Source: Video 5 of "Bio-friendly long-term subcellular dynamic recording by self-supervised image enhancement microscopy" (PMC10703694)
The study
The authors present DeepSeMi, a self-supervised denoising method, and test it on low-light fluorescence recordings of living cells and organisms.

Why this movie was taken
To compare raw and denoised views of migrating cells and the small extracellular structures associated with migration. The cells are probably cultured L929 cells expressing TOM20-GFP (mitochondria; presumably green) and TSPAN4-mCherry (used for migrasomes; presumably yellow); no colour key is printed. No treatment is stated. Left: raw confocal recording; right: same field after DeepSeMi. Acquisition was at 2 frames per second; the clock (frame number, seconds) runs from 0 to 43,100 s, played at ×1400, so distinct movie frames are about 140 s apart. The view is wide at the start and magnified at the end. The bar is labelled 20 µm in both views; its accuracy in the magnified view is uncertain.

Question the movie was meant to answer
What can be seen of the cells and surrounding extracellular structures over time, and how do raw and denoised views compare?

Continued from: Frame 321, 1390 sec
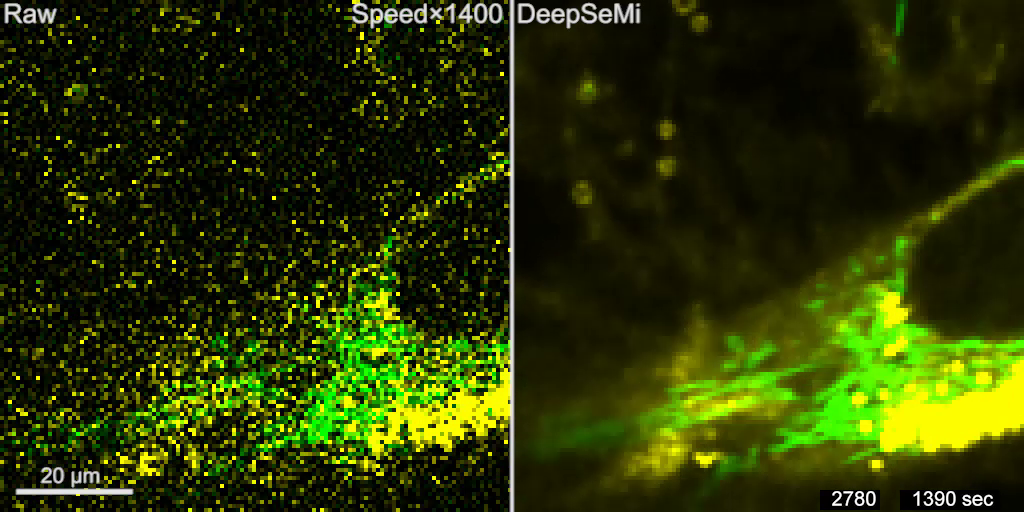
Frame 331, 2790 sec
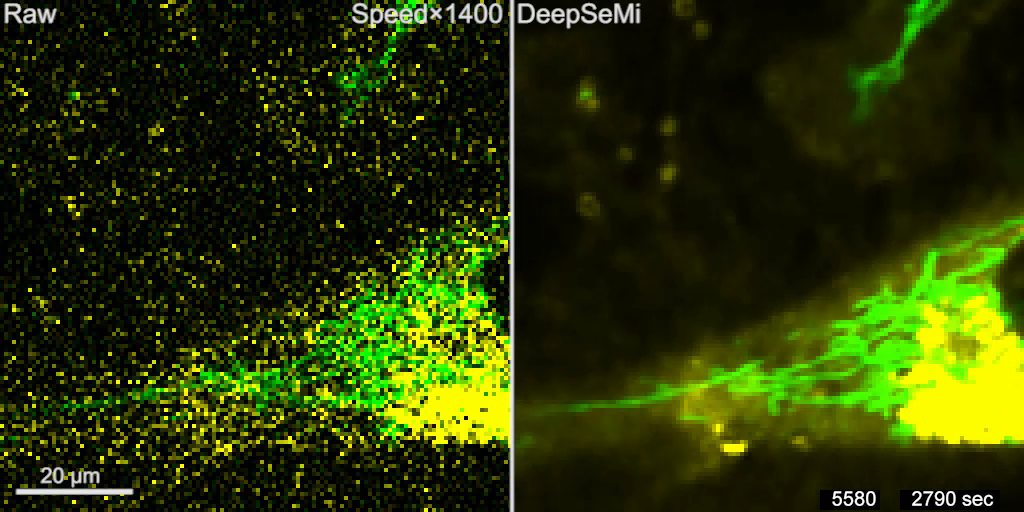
The main cell migrates in stops and starts, so the steady pace in my last note did not hold. Until 1950 s its nucleus drifted slightly tailward and had barely moved by 2230 s, then went quickly away by 2790 s. A bright TSPAN4 body at the rear shifted the same way while the outlying rings stayed fixed, so this is cell movement, probably rear tension relaxing, then adhesions giving way.

TSPAN4 bodies that lined the nuclear rim at 1670–1950 s joined a large cluster behind the nucleus by 2510 s, probably endolysosomes gathering there. The rear narrowed to a straight-edged wedge, with a long mitochondrial strand along the tail, the same tail and trailing cluster that the wide view shows behind the lower cell.

The neighbour's renewed protrusion is confirmed. Its TSPAN4 lobe spread by 1670 s, became ragged at 1950 s, then broadened as a mitochondrial bundle extended into it, clear even in the raw view.

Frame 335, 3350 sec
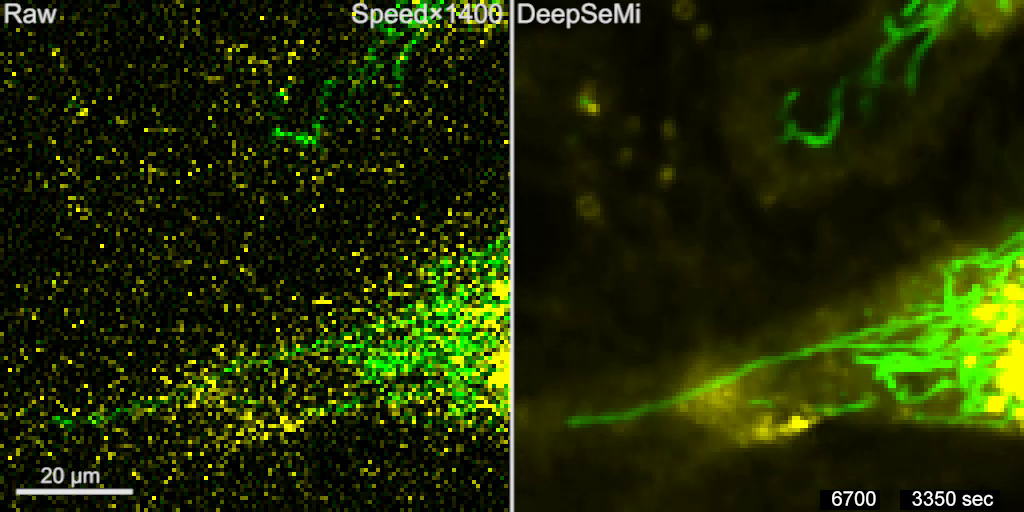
The main cell completes the step that began before 2790 s: its nucleus leaves the crop by 3070 s and most of the TSPAN4 cluster follows by 3350 s, so the rear is being drawn along behind the body. The tangled mitochondria straighten into longer, roughly parallel tubules, probably pulled into line as the rear stretches. The tail's mitochondrial tip withdraws by 3070 s and then holds, so something, perhaps a remaining adhesion, still resists. The tail strand looked separate from the body network at 3070 s but joins it by 3350 s, through renewed contact, fusion or a focus change. The bright TSPAN4 body at the rear margin keeps moving bodyward, so it is still attached to the cell rather than shed.

The neighbour's lobe advances, and mitochondria follow: a faint patch ahead of the bundle at 3070 s becomes a hooked tubule near its front, visible even in the raw view. The rings stay put, some dimmer, and one retains TOM20 signal.

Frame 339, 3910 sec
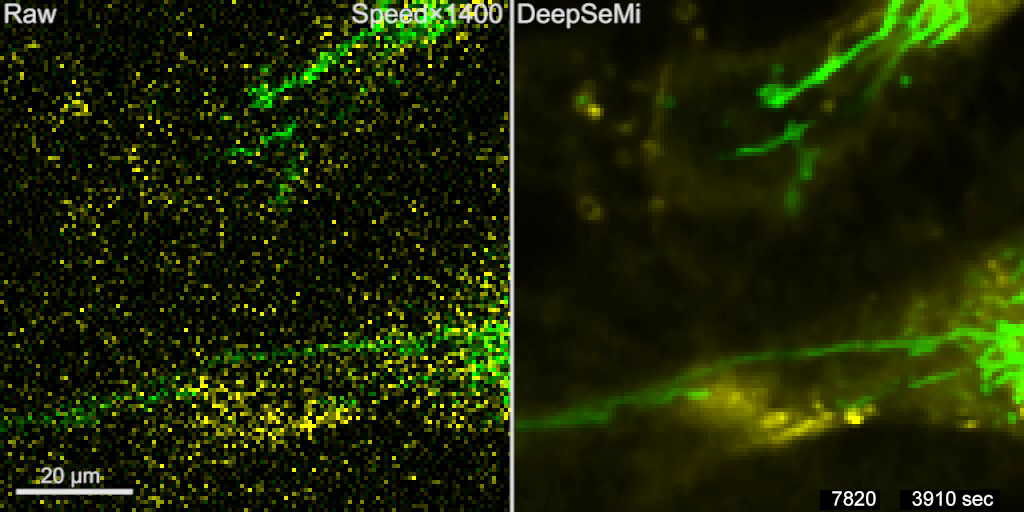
The main cell's body keeps pulling away while its tail stays extended. By 3910 s the TSPAN4 cluster has left the crop and the tangled mitochondria have thinned to the edge, leaving mainly one long, straight strand behind them. That strand appeared broken at 3630 s but looks continuous by 3910 s, through reconnection or a focus change. Its far tip, which I described as held, now reaches beyond the crop against the body's direction, clear even in the raw view. Outward transport along microtubules probably contributes, since being dragged by the body would not do this. The TSPAN4 body at the rear margin spreads into streaks and spots, perhaps as membrane stretches there.

The neighbour's lobe advances on the rings. Mitochondria branch within it by 3630 s, then form a blunt-ended bundle beside a separate-looking branched piece. A thin curved TSPAN4 line, probably the leading edge, reaches the nearest rings, whose positions appear altered; the outermost stay fixed. The edge may be pushing or covering them.

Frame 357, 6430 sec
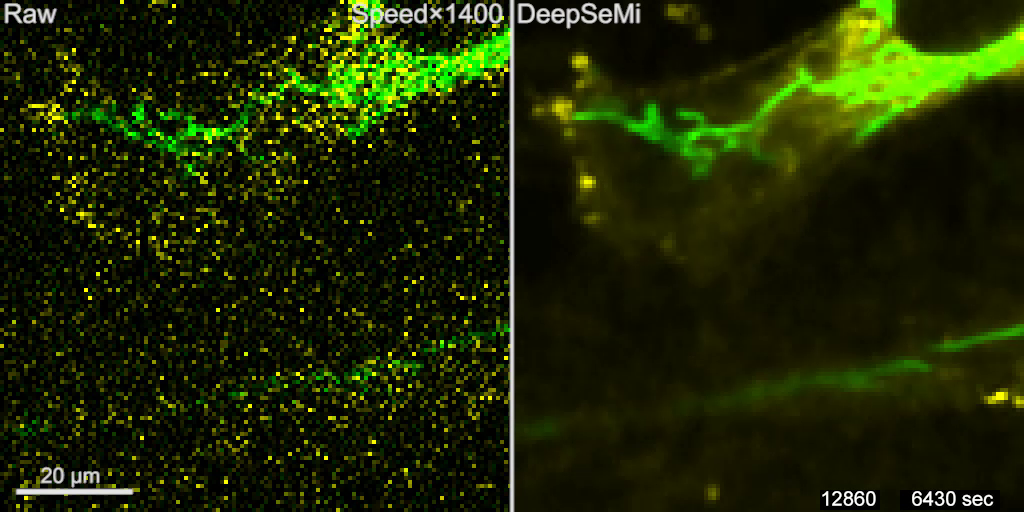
The neighbour's lobe stops advancing at the old rings. Its edge reaches them by 5310 s and then holds, while TSPAN4 dots and short spikes brighten along the front. The lowest hollow ring gives way to dots, and the others no longer keep a clear pattern. The edge has probably covered or displaced these remnants, so some dots may be new cell membrane rather than old migrasomes. Mitochondria reach the front as one long tubule, look broken at 5590–5870 s, then form a branched strand reaching the dots. From 5590 s a dense mitochondrial mass moves in behind, against the lower rim of the cell's nucleus, which shows as a dark hollow at the crop edge. The lobe's upper side now looks drawn taut, suggesting tension on an anchored tip.

The main cell's rear keeps thinning. Its parallel tubules leave by 5870 s, the tail's TSPAN4 patch fades, and the bright TSPAN4 body moves steadily bodyward. One mitochondrial strand remains, with a small gap near its body end, in keeping with the wide view.

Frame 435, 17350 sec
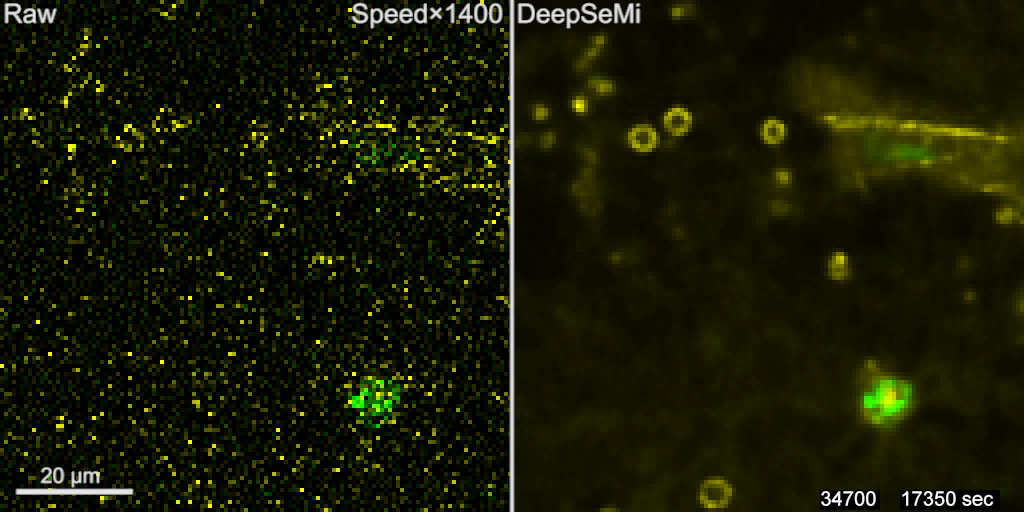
The neighbour, the wide view's upper cell, extends, retracts and extends again over the same ground. Its lobe has withdrawn by 8110 s, but by 10,070 s a narrow, mitochondria-filled process reaches past the old rings. This collapses by 12,030 s into a fan of straight TSPAN4 strands, probably retraction fibres. The fan thins, and a lamella carrying a few mitochondria regrows along it. By 15,390 s three hollow rings lie where strands had run, and they look larger by 17,350 s, fitting migrasomes swelling on fibres. The dots at the old rings outlast the lobe, so I was wrong to suspect new cell membrane: most are probably anchored remnants.

Below, a dot swells in place into a ring by 10,070 s, while another ring collapses to a dot by 17,350 s, probably by deflating.

The main cell's tail strand fragments by 8110 s. The main mitochondrial piece creeps about 4 µm bodyward until about 12,030 s, while a small TOM20 speck left farther out follows it, closing the gap until it disappears by 13,150 s. A shortening membrane thread too thin to see probably draws the speck in. The main piece later slips back a micrometre or two and by 17,350 s has rounded up around TSPAN4 with no thread visible, supporting severing.

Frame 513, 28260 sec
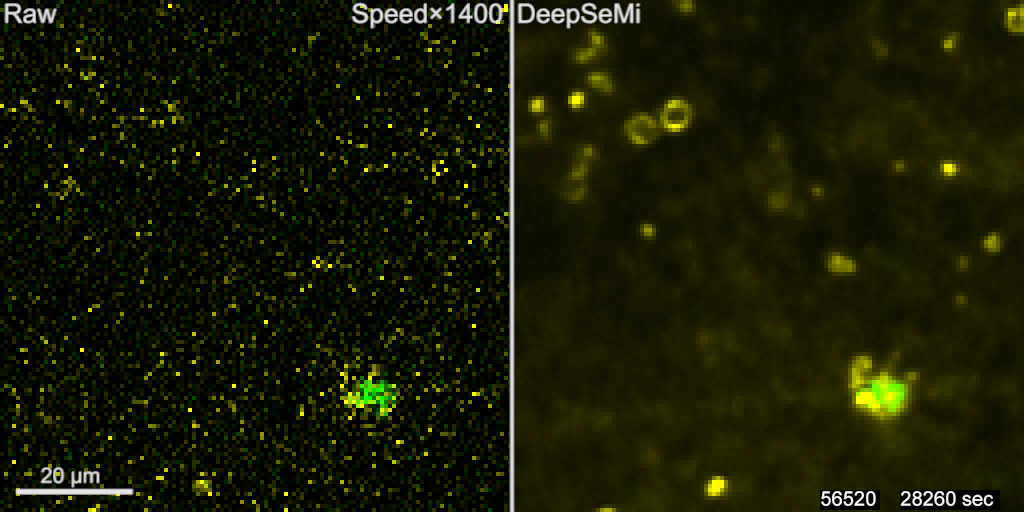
The neighbour has abandoned this ground, leaving mainly TSPAN4 remnants. The hollow ring just ahead of its tip was lost between 17,350 and 17,630 s as the lobe's edge widened beside it, so the edge probably burst, detached or took up the ring. The process retracted, returned to that site by 19,030 s and was filled by two long mitochondrial tubules at 19,310 s, clear even in the raw view. A short TSPAN4 streak then lay where the ring had been, probably a retraction fibre from the withdrawing margin. By 20,990 s the process had gone, leaving only a faint mitochondrial trace at the crop edge.

Several TSPAN4 dots appear on the vacated side from 24,620 s, and the brightest intensifies by 26,580 s. This delay fits TSPAN4 concentrating at migrasomes on faint retraction fibres, but drifting vesicles could also have settled there. The lowest ring became a compact bright dot by 19,310 s and stayed so, probably by deflating; the paired rings persist, one dimming late.

The severed mitochondrial remnant stays fixed but active in shape: a TSPAN4 bulge, present in most views, and short spikes by 26,580 s suggest its membrane is still remodelling.

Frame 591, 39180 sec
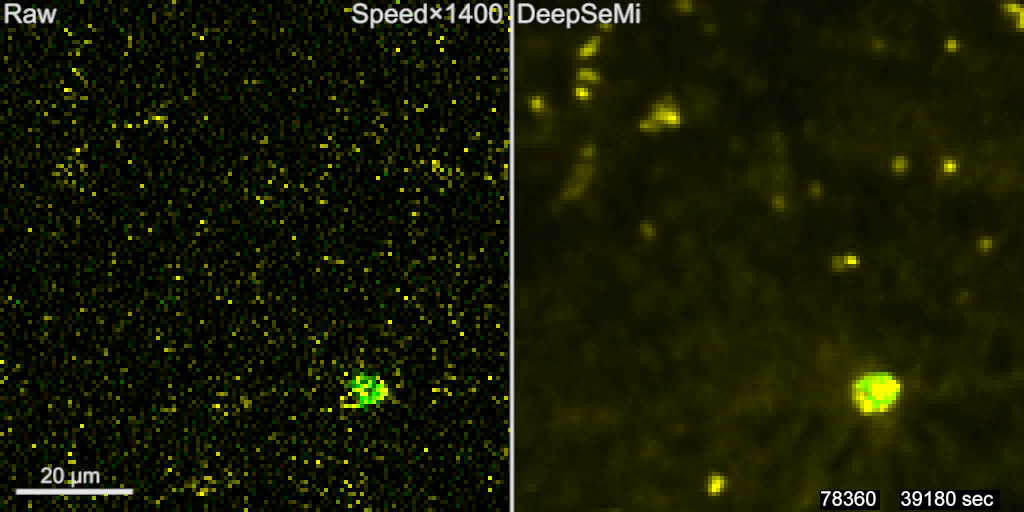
The TSPAN4 remnants are ageing where they lie, with no cell body in view to disturb them. The paired rings, intact at 28,820 s, shrink together by 29,380 s and by 29,940 s form one small bright cluster that stays at the same site and compacts further by 39,180 s. Membrane therefore survives while the hollow lumens are lost, which fits rupture or deflation, and the simultaneous loss suggests that the two were linked or shared a trigger. Fusion is possible, but would be expected to leave a larger ring. The ring at the far upper margin also becomes a solid patch by 35,540 s, and the nearby chain draws into a streak. The brightest new dot persists and a dim neighbour strengthens from about 32,180 s, by TSPAN4 accumulation or ring compaction.

The severed mitochondrial remnant stays lively until late: its bulge forms a ring at 31,900 s, gives way to a thin spike at 35,540 s, and by 39,180 s everything is drawn in, leaving a smooth, round body that retains TOM20. Losing cortical actin or adhesion probably lets it round up, preceding the swelling seen later in the wide view.

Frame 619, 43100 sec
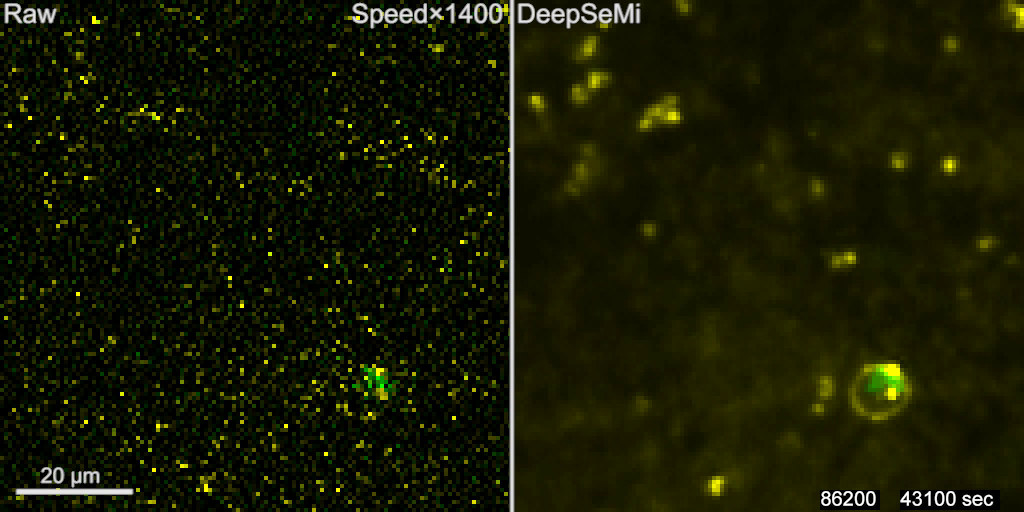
The severed mitochondrial remnant finally fails as a compartment, and it does so abruptly. It still changes shape before this, with a small TSPAN4 protrusion at 41,140 s and an oval outline at 42,260 s, so the rounding I described at 39,180 s was not its final state. At 42,820 s it is still a filled body with TSPAN4 partly at its rim; by 43,100 s, less than five minutes later, it is a thin TSPAN4 shell only modestly wider than the former body, with a dimmer TOM20 patch and bright TSPAN4 spots gathered on one side. Folded membrane has probably been pushed out by water entry as energy-dependent ion pumping and cortical support failed, lifting the membrane off the condensed mitochondria; a large blister would look similar. The raw view shows the reduced TOM20 patch but no obvious ring; averaged around the remnant, however, raw TSPAN4 signal does peak near the shell's radius, so the shell is probably real. Raw TOM20 and TSPAN4 both drop by roughly 40%, through lost material or a shift out of focus. It appears at the last time point only, so what follows is unknown.

Two TSPAN4 dots appear beside it together with the swelling, probably shed membrane, though vesicles could have drifted in. Most other remnants, including the collapsed paired rings, stay in place, so this looks like a local failure rather than field-wide damage.

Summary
These cells, probably L929 fibroblasts, migrate by extending lamellae, pulling mitochondria into lasting protrusions and drawing in the rear. The lower cell moved persistently from 0 to about 9,000 s, leaving a tail whose mitochondrial patch was probably severed by 12,310 s. The upper cell alternated between competing fronts. Both collapsed into straight TSPAN4 strands, probably retraction fibres, by 12,030 s; it turned at right angles by 24,620 s, then reversed after meeting the lower cell and left by 40,300 s. The left cell mostly reshaped in place.

Strands faded over an hour or so, whereas many rings, probably migrasomes, stayed anchored for hours; the oldest, above the left cell, largely dimmed within two. Three appeared where strands had run by 15,390 s, and many later became dots. The severed remnant stayed compact but changed shape until 42,820 s, then swelled into a hollow TSPAN4 shell by 43,100 s. Tubular mitochondria argue against severe light damage. The magnified part is a fourfold crop of the same recording, covering the lower cell's rear, so it adds detail rather than independent confirmation.

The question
The movie answers partly. Both views show cell bodies, thick mitochondria, perinuclear clusters and the severed patch. DeepSeMi makes retraction strands, spikes and hollow rings legible (wide view, 0 and 16,230 s) and shows strands giving way to rings (magnified, 10,070–17,350 s). The raw view supports the mitochondrial movements at 3,910 s. It does not show the remnant's ring at 43,100 s by eye, but raw signal averaged around the remnant does peak at the shell. Persistence at fixed sites supports real structures, and in a companion movie with denser fibres some hollow rings are visible even in raw data; no high-light reference tests the faintest ones. The denoised background brightens over time, so its intensities should not be compared across hours. Retractosomes, the small remnants of broken fibres, cannot be told from small or deflated migrasomes. The magnified bar is twice too long if the wide one is right; sizes here follow the wide bar, which gives plausible nuclei.

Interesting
1. A cell fragment outlives its severing. The mitochondria-bearing tail remnant persisted for over eight hours, remodelled, then swelled within five minutes. A second mitochondria-bearing body, present at 0 s on an old strand above the left cell, stayed compact for all twelve hours, and a retreating cell in the companion movie also leaves a mitochondrial strand apart from its body. The remnant may have kept energy and ion balance until a late failure. Blebbisomes, larger shed fragments with working mitochondria, last up to 72 h in other work [PMC12540046], though they form by blebbing. Persistence is clear; severing is probable and the mechanism a guess. Test with membrane-potential, ATP and calcium reporters, osmotic shifts and serial electron microscopy.

2. Rings collapse to dots while staying anchored. The paired rings did so together between 28,820 and 29,940 s, and two beside the left cell at about 39,000 and 42,000 s. Migrasomes are known to rupture and release their contents [PMC9023195]; here membrane remains. Collapse is fairly certain, rupture less so; focus and denoising could contribute. Test with a luminal fluorescent protein, z-stacks and brighter raw imaging.

3. The upper cell regrows along its own retraction strands, at 7,830 s and 13,990 s. Old fibres or adhesion sites may act as a spatial memory. Confidence is low, from one cell. Test by laser-cutting fibres, lowering TSPAN4 (which should mainly affect migrasomes) and comparing regrowth directions across many cells with chance.

